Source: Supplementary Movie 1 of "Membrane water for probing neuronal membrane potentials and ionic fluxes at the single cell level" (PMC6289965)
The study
The authors test whether label-free second harmonic (SH) light, which they attribute largely to oriented water at the membrane, can map membrane potential in living cultured mouse cortical neurons.

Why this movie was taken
Neurons (no dye; three cell bodies and processes, apparently those of Fig. 3, 15 days in vitro) are perfused with normal buffer and switched twice to 50 mM K+ (about 1 min to 1 min 45 s and 2 min 45 s to 3 min 40 s). Low K+ is labelled 3 mM in the movie but 5 mM in the paper. A title card with the set-up comes first. Data layout: left, solution protocol and cell-averaged traces of SH change and potential; top middle, SH intensity (counts); top right, K+ efflux; bottom middle, % decrease in SH; bottom right, membrane potential (mV, -80 to -30). Potential and efflux are calculated from SH, not measured separately. Colours are value scales. 0.6 s per frame, about 300 s; clock in seconds. Scale bar 20 µm.

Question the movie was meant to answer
How do SH intensity, calculated membrane potential and K+ efflux vary across the cells and over time as extracellular K+ is changed?

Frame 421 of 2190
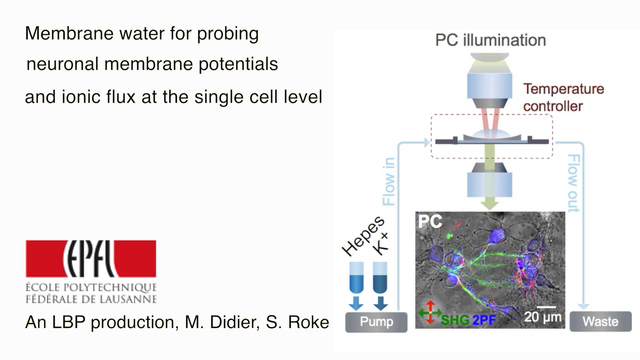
The system is a small network of living cortical neurons, whose resting potential rests mainly on a K+ gradient: the Na+/K+ pump keeps K+ high inside, and K+ leaking out through open channels leaves the interior negative. The resulting field across the membrane is thought to help orient nearby water, and the authors attribute much of the membrane's second harmonic (SH) light to that asymmetry. Raising outside K+ from a few mM to 50 mM should shift the K+ equilibrium potential by roughly 60 mV and depolarise the cells; if the water idea holds, SH should fall, then recover on washout. The pump, fed by Hepes buffer and K+ reservoirs, delivers that challenge at controlled temperature.

No response can be read yet, because this is the set-up card. Its example culture shows rounded somata joined by long neurites, a connected network. SH marks neurites according to the polarisation axis they lie along, as expected from aligned microtubules, a known SH source in axons, so not all SH need come from membrane water. Two-photon fluorescence fills the somata and, without dye, is probably intrinsic, perhaps from metabolic cofactors such as NAD(P)H. The resting potential of the recorded neurons remains to be shown.

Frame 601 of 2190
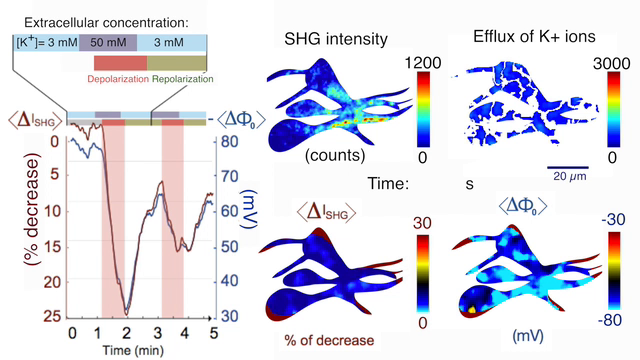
The neurons appear to be at or near rest: the maps put most somata and processes between about -80 and -65 mV, as expected when K+ leak dominates the membrane. The clock is blank and the maps are a held still, so this timing is inferred. One spot in the lowest soma reads near -47 mV, which could be a local difference or noise. Almost no SH has been lost, provided the loss map follows the same value scale as the SH map; the bar printed beside it does not match. The saturated rims and process tips, flat across both bottom maps, are probably mask or low-signal artefacts rather than depolarised membrane. SH is strongest along the process that runs from the lowest soma through the junction of processes and beyond, perhaps partly from aligned microtubules. Calculated K+ efflux is low and patchy.

The printed traces already give the averaged outcome. The first K+ challenge takes SH to almost 25% below the axis zero, about 27% below the first-minute level, with calculated potential near -32 mV, close to the roughly -30 mV reported for neurons in 50 mM K+ (PMC7711227). The second reaches only about 15% and -50 mV. Recovery is incomplete both times. Slow solution exchange probably delays the first response, while incomplete washout or altered conductances could blunt the second.

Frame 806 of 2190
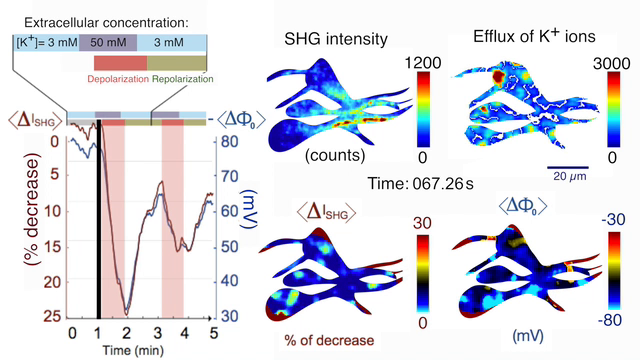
For the first minute the neurons hold near rest. The printed average drifts only between about -80 and -75 mV, with a dip near 40 s that recovers, and its collapse has not begun at 67 s, about 7 s after the switch to 50 mM K+. The mapped average has just started to move, from about -74 to -70 mV. High K+ is probably still replacing the solution around the cells.

Beneath that average, patches of apparent depolarisation wax and wane. The spot in the lowest soma fades by about 12 s, returns near 27-35 s and again by 55-58 s, and is gone by 67 s, so it flickers rather than marking a fixed patch of membrane. Brief efflux foci come and go as well, in the middle and lowest somata near 18 s and in the upper soma near 30 s. A patch in the upper soma now reads near -50 mV, but the strong efflux focus on that soma sits on its flank, roughly 10 µm away, rather than over the patch. Local channel opening or spontaneous synaptic input could contribute, but membrane patches on one soma normally equalise within milliseconds, so slow SH fluctuation is likelier. Once 50 mM K+ reaches membrane near -78 mV, K+ should initially be driven inward, so this efflux needs caution.

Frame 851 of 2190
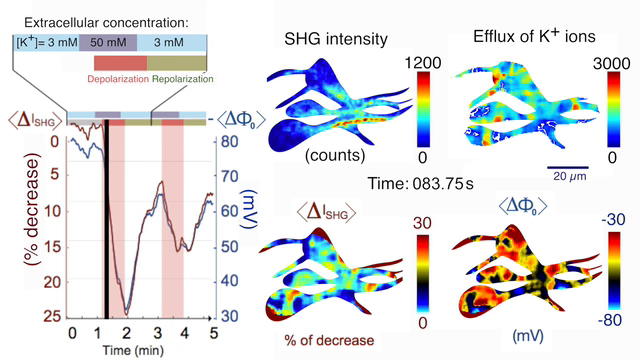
The neurons are now depolarising, beginning about 10 s after the switch. Patches appear in the lowest and upper somata by 70 s, and all three somata are involved by 76 s. By 84 s much of their membrane reads about -55 to -35 mV. A spread over seconds fits K+ gradually replacing the medium, far slower than channel gating. Opening Na+ and Ca2+ channels and synaptic glutamate release probably add depolarisation.

The junction where processes converge lags the somata by a few seconds, and part of the lowest soma still reads near -70 mV beside membrane near -40 mV. Such steps should not persist in electrically continuous cytoplasm. The junction also has strong SH, so a constant microtubule contribution could dilute its fractional loss; uneven K+ arrival or channel distribution is less easily reconciled with true voltage steps.

The mapped potential has already covered more than half of its route to -30 mV, yet the loss map averages only about 10-11%, far below the 25% or so that the full response reaches. SH cannot trail a voltage calculated from it, so the panels were probably averaged over different time windows. Calculated K+ efflux only begins to broaden while the upper-soma focus fades. Outward flow requires potential above the local K+ equilibrium, about -25 to -30 mV at 50 mM, so it is plausible only while outside K+ remains lower.

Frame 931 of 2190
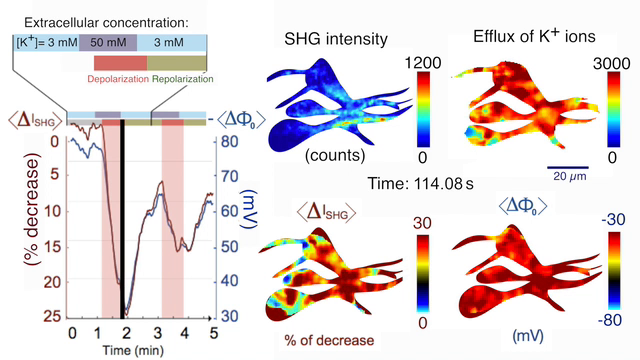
The neurons have now depolarised almost throughout: mapped membrane reads mostly about -40 to -30 mV by 109 s, and the average is near -34 mV at 114 s. In other cultures 50 mM K+ likewise brings neurons to about -30 mV, and 10-15 mM or more is enough to stop their spiking (PMC7711227), so most voltage-gated Na+ channels are probably inactivated here. The lowest soma's negative patch lasts to about 99 s, then fades, and this convergence fits K+ reaching all membrane. The cells stay depolarised 9 s after the switch back, consistent with the delay at onset.

The junction catches up and now loses close to 30% of its SH, which weakens my idea that constant microtubule signal diluted its response; local delay is likelier. Parts of the lowest soma have lost only about 10-15% yet are assigned similar voltages. That mismatch is what a loss map running behind the voltage map would give, although uneven conversion from place to place could add to it.

Calculated K+ efflux intensifies in the upper soma first and in the junction last, the order in which the potential changed. Its rise trails the mapped potential by about 12 s, as the SH loss does, so it cannot be read as channels opening after depolarisation.

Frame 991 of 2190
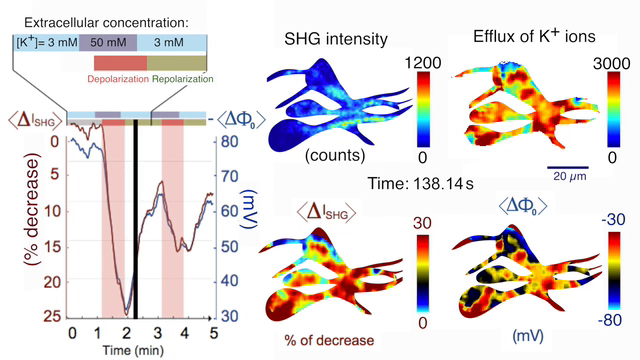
The neurons are now repolarising. The printed average is most depolarised, near -32 mV, at about 2 min and recovers to roughly -45 mV by 138 s; the voltage map turns some 8 s sooner. More negative patches are clear by 123 s on the upper soma's flank and the lowest soma's neck, then spread through the somata to about -60 mV or beyond. This gradual onset, well after the switch back in the trace, fits K+ slowly washing out. The junction again lags, near -45 to -40 mV, consistent with slower exchange among crowded processes. Na+/K+ pumping probably helps restore the gradients.

Calculated K+ efflux peaks across all cells near 123 s, then wanes in the somata before the junction. In principle, falling outside K+ should drive K+ out while the membrane is still depolarised. Here, however, the efflux average simply repeats the mapped potential about 13 s later, and fractional SH loss, the source of that potential, also peaks about 11 s after it. The late efflux peak is therefore better explained by the timing of the panels than by a washout current.

The same delay probably explains the lowest soma, which still shows about 25% SH loss while its assigned potential already becomes more negative.

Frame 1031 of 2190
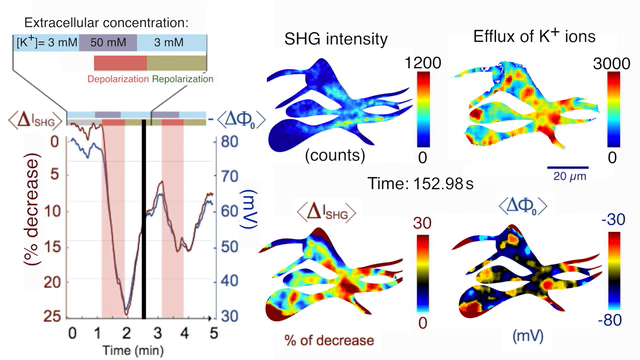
The neurons repolarise further, from about -45 to -60 mV on average in 15 s, roughly 1 mV per second. That pace fits K+ washing out of the bath, with potential following the K+ equilibrium down. Most soma membrane now reads about -55 to -70 mV. The junction follows mainly after 147 s, reaching about -55 mV, but keeps a focus near -40 mV.

Most of the lowest soma now regains SH, its loss easing from about 24% to 16% away from its far end, some 12 s behind its return toward negative potential. The far end does not follow: it had stayed depolarised through early washout, shrinks briefly near 144 s, then grows again to near -35 mV by 150 s, and its SH loss stays above 25%. Real membrane could not hold that step beside -65 mV, so a local SH loss, perhaps from slight movement or focus shift, is likelier. The part of this end covered by the efflux map also reads high.

Calculated K+ efflux falls across the somata and lingers around the junction and one end of the middle soma. A shrinking outward driving force would do this as potential nears K+ equilibrium, but the fall also repeats the earlier repolarisation at the same delay, so it adds little independent evidence.

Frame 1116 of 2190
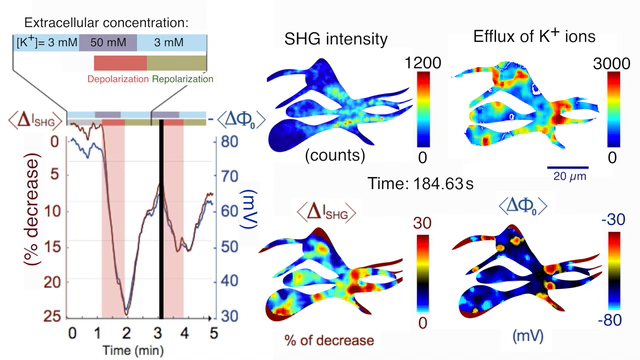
The neurons keep repolarising even though 50 mM K+ was switched back on at about 165 s. Their average holds near -60 mV until about that time, then climbs to about -65 mV by 185 s. A lag of some 20 s, longer than the 10-14 s seen at the first challenge, suggests that low-K+ solution was still reaching the cells. Na+/K+ pumps, stimulated by Na+ gained during depolarisation, may add to this late recovery. The average stays short of the original -78 mV, probably from residual K+ or a persistent inward leak.

Most soma membrane now reads about -65 to -75 mV. The lowest soma's far-end patch shrinks after about 170 s and largely disappears from the voltage map, while part of that end still loses 25-30% of its SH. The delay between the two maps is long enough to account for this, so it need not mean that voltage and SH have come apart there.

Depolarised foci on the process side of the junction strengthen by 174 s, then shrink. Calculated K+ efflux stays strong there, rises again in the upper soma and eases in the other two. The upper-soma rise follows a brief depolarised patch in the same soma near 169 s, again about 12 s later.

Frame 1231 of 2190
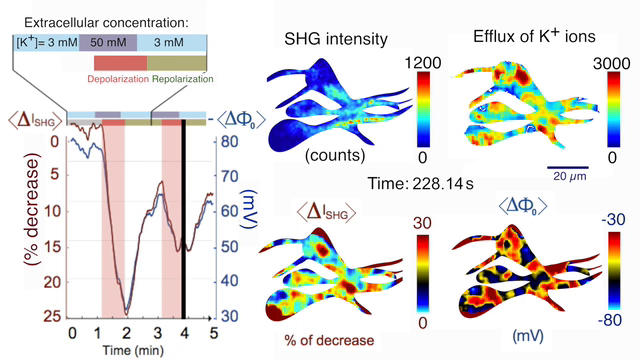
The neurons depolarise again, but less and more slowly: their average slides from about -65 to -50 mV over roughly 30-35 s, about 0.5 mV per second and about half the first rate. The fall starts some 20 s after the switch, so bath exchange still seems to set the pace. This second exposure is longer, so duration alone cannot explain the smaller response. Incomplete K+ exchange is likely; inactivated Na+ and Ca2+ channels or depleted synaptic glutamate may also contribute.

The upper soma leads by about 198 s, while most of the lowest soma stays near -65 mV and its far end regains SH. The other somata follow from about 206 s. By 228 s all three are mosaics from about -30 to beyond -60 mV, unlike the near-uniform first response, so -50 mV averages unequal patches that continuous cytoplasm should not sustain.

Calculated K+ efflux first falls in the middle and lowest somata, then rises from the upper soma outward. Early loss of efflux could suggest a weakened or reversed K+ gradient, but the average efflux trough near 198 s lags the most negative mapped potential near 186 s by the same 12 s as in the first challenge. Efflux and SH loss both repeat the voltage map late, so neither shows independently what the second K+ pulse did to K+ flow.

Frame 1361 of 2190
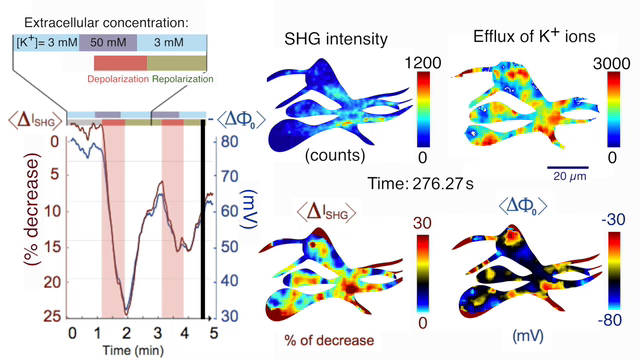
The neurons repolarise again, but late and slowly. Their average stays near -50 mV until about 243-250 s, apart from a brief shift of a few mV that is no larger than the baseline drift, then reaches roughly -60 mV by 276 s. In the printed trace the lag after the switch back is some 20-25 s, against about 13 s at the first washout, and recovery runs near 0.4 mV per second, roughly half the earlier pace. Slow exchange in the bath could explain both; Na+/K+ pumping may assist.

The upper soma first depolarises more widely, to near -35 mV over much of its body at 243 s, so late-arriving K+ probably still acted there. By 276 s most soma membrane reads about -55 to -70 mV, with a depolarised focus left near the upper soma's apex. The junction's assigned potential recovers while part of it still loses 25-30% of its SH, which is the usual delay of the loss map behind the voltage map.

Calculated K+ efflux is strong in the upper soma near 245-260 s and in the junction near 265 s, then wanes, lingering at the junction. It would fit K+ leaving as its outside level falls, but both peaks come about 10-12 s after the same regions were most depolarised in the voltage map, so it follows the calculated potential rather than revealing a separate washout current.

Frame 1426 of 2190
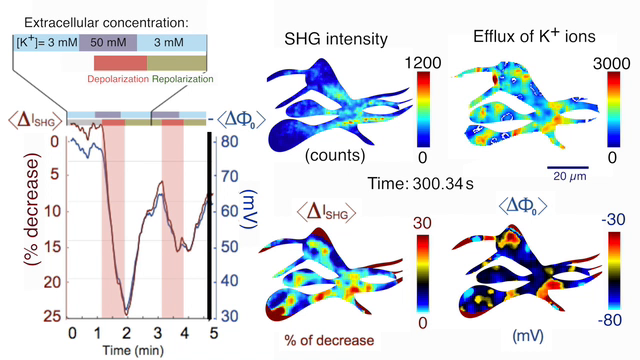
The neurons finish repolarising to about -63 mV, and the averaged trace flattens over roughly the last 10 s. They thus return close to the -65 mV reached after the first washout, but not to the original -78 mV. Recovery to a similar level argues against damage that builds with each exposure; residual K+, an inward leak or slow SH drift could explain the shared shortfall. The washouts are too brief to separate these.

Most membrane of the somata now reads about -60 to -70 mV. The upper soma's apical focus shrinks by 288 s, then returns near -35 mV by 300 s. The junction's lower process does the same, recovering to about -53 mV near 287 s before reading about -38 mV at the end. These wandering foci more probably reflect residual SH variation than sustained voltage differences.

With outside K+ low, depolarised membrane should drive more K+ out, yet calculated efflux at the lower process falls as its potential reads more depolarised. The fall comes about 12 s after that process had briefly repolarised, so it matches the earlier potential and needs no change in K+ permeability. Efflux also falls in much of the somata, as expected from their repolarisation.

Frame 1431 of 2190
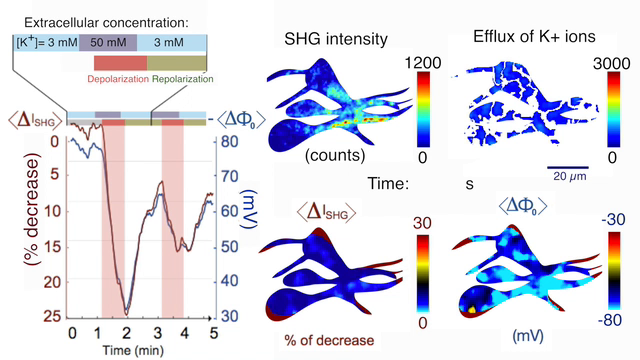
The neurons did not suddenly return to rest: the recording ended at 300 s, and the movie has apparently restarted. The clock and time cursor are gone, and the maps match the opening resting still, including the spot near -47 mV in the lowest soma. The saturated rims and tips stay unchanged across this jump, supporting my reading of them as artefacts.

The restart does place rest beside the final state. At rest, the junction and middle soma read about -80 to -70 mV with little SH loss; by 300 s the junction's lower process and the upper soma's apex still looked depolarised, so the average shortfall was spatially uneven. Calculated K+ efflux is low and broken in this still but was widespread at the end. The still exaggerates that contrast: once the clock ran in the first minute, mapped efflux averaged about twice the still's level, and the end is some 1.7 times that. Raised efflux does not favour an inward leak over residual K+ or SH drift, because it follows from the same calculated potential.

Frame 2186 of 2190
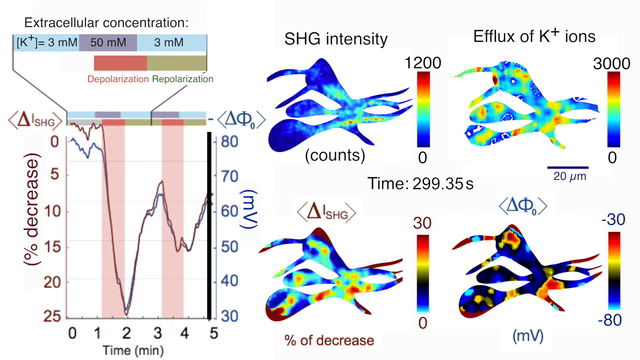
The neurons have not gone through a third K+ challenge: the clock has run back to 299 s, and the maps repeat the first pass at a fixed offset, so this is the same recording replayed and cannot serve as a replicate. They again end partly repolarised near -63 mV, about 15 mV short of their starting potential. Most membrane reads about -55 to -70 mV, with foci near -35 mV at the upper soma's apex and the junction's lower process.

The SH itself stays weaker than in the first minute, by about 18% along the bright processes and junction and about 16% over all the cells, so the shortfall is not created only by the voltage conversion. A lingering inward leak could contribute, but slight focal drift or altered microtubule signal would also lower SH there.

Calculated K+ efflux remains widespread, strongest on the upper soma's flank rather than its depolarised apex. The delay between the maps does not readily explain this one, because that flank was not clearly depolarised 12 s earlier either. Uneven K+ permeability could separate them, but the focus lies at the very margin of the map, where the calculation is least secure.

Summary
These neurons set their resting potential mainly through K+ leak, with the Na+/K+ pump maintaining the gradient. The field across the membrane is thought to orient nearby water, so depolarisation should lower SH. The cells held near -78 mV for the first minute. About 10-14 s after 50 mM K+ was switched on, SH fell and calculated potential collapsed over tens of seconds, reaching about -32 mV near 120 s, close to the roughly -30 mV reported for neurons in 50 mM K+ (PMC7711227). The somata depolarised in patches a few seconds before the junction of processes. After the switch back at 105 s, the average recovered to about -65 mV by 185-190 s, the junction again lagging. The second challenge (165-220 s) reached only about -50 mV, at about half the rate and in a mosaic, and recovery ended near -63 mV at 300 s. Delays of roughly 10-25 s suggest that bath exchange, with some smoothing of the data, rather than channel gating, sets the pace. Calculated K+ efflux peaked near 123 s, but it repeats the mapped potential about 13 s late. The replay is not a replicate.

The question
The movie answers partly. Averaged SH falls and recovers with each K+ exposure: to almost 25% then about 15% below the axis zero, with calculated potential near -32 then -50 mV (traces in all data frames). The maps show unequal timing: somata depolarise before the junction (frames 851 and 931) and begin repolarising before it (991 and 1031). Efflux is low and patchy at rest (601), broadens during depolarisation, peaks in early washout (near 953) and ends at about 1.7 times its first-minute level (2186). However, potential and efflux are both calculated from SH, with no electrode or independent K+ measurement here, and the map panels are not aligned in time. The movie supports slow average tracking but cannot validate local voltages, or the order of voltage and flux.

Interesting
First, the second response is smaller despite longer exposure, and neither recovery reaches the starting potential; SH itself ends about 16% below its first-minute level. Incomplete K+ exchange, an inward leak or SH drift could explain this. I am confident of the difference, but not its cause. Patch clamp with a K+-sensitive electrode beside the cells, plus a time control without K+ steps, would separate them.

Second, neighbouring patches on one soma differ by tens of mV for seconds (frames 851, 1031, 1361). Continuous cytoplasm should equalise them within milliseconds, so SH variation is more likely than true voltage steps. I am fairly sure. Simultaneous voltage-dye imaging and repeated SH maps under voltage clamp would test it.

Third, fractional SH loss trails the potential calculated from it by about 12 s, and efflux by 12-13 s, in both challenges (compare 931 with 991, and 1116 with 1231). A source cannot lag what is derived from it, so different averaging windows are likelier than biology. This accounts for many apparent mismatches between the maps and for efflux peaking only at washout. I am confident of the lag, but its origin is a guess. Recalculating all maps from the raw SH with one averaging window would test it.

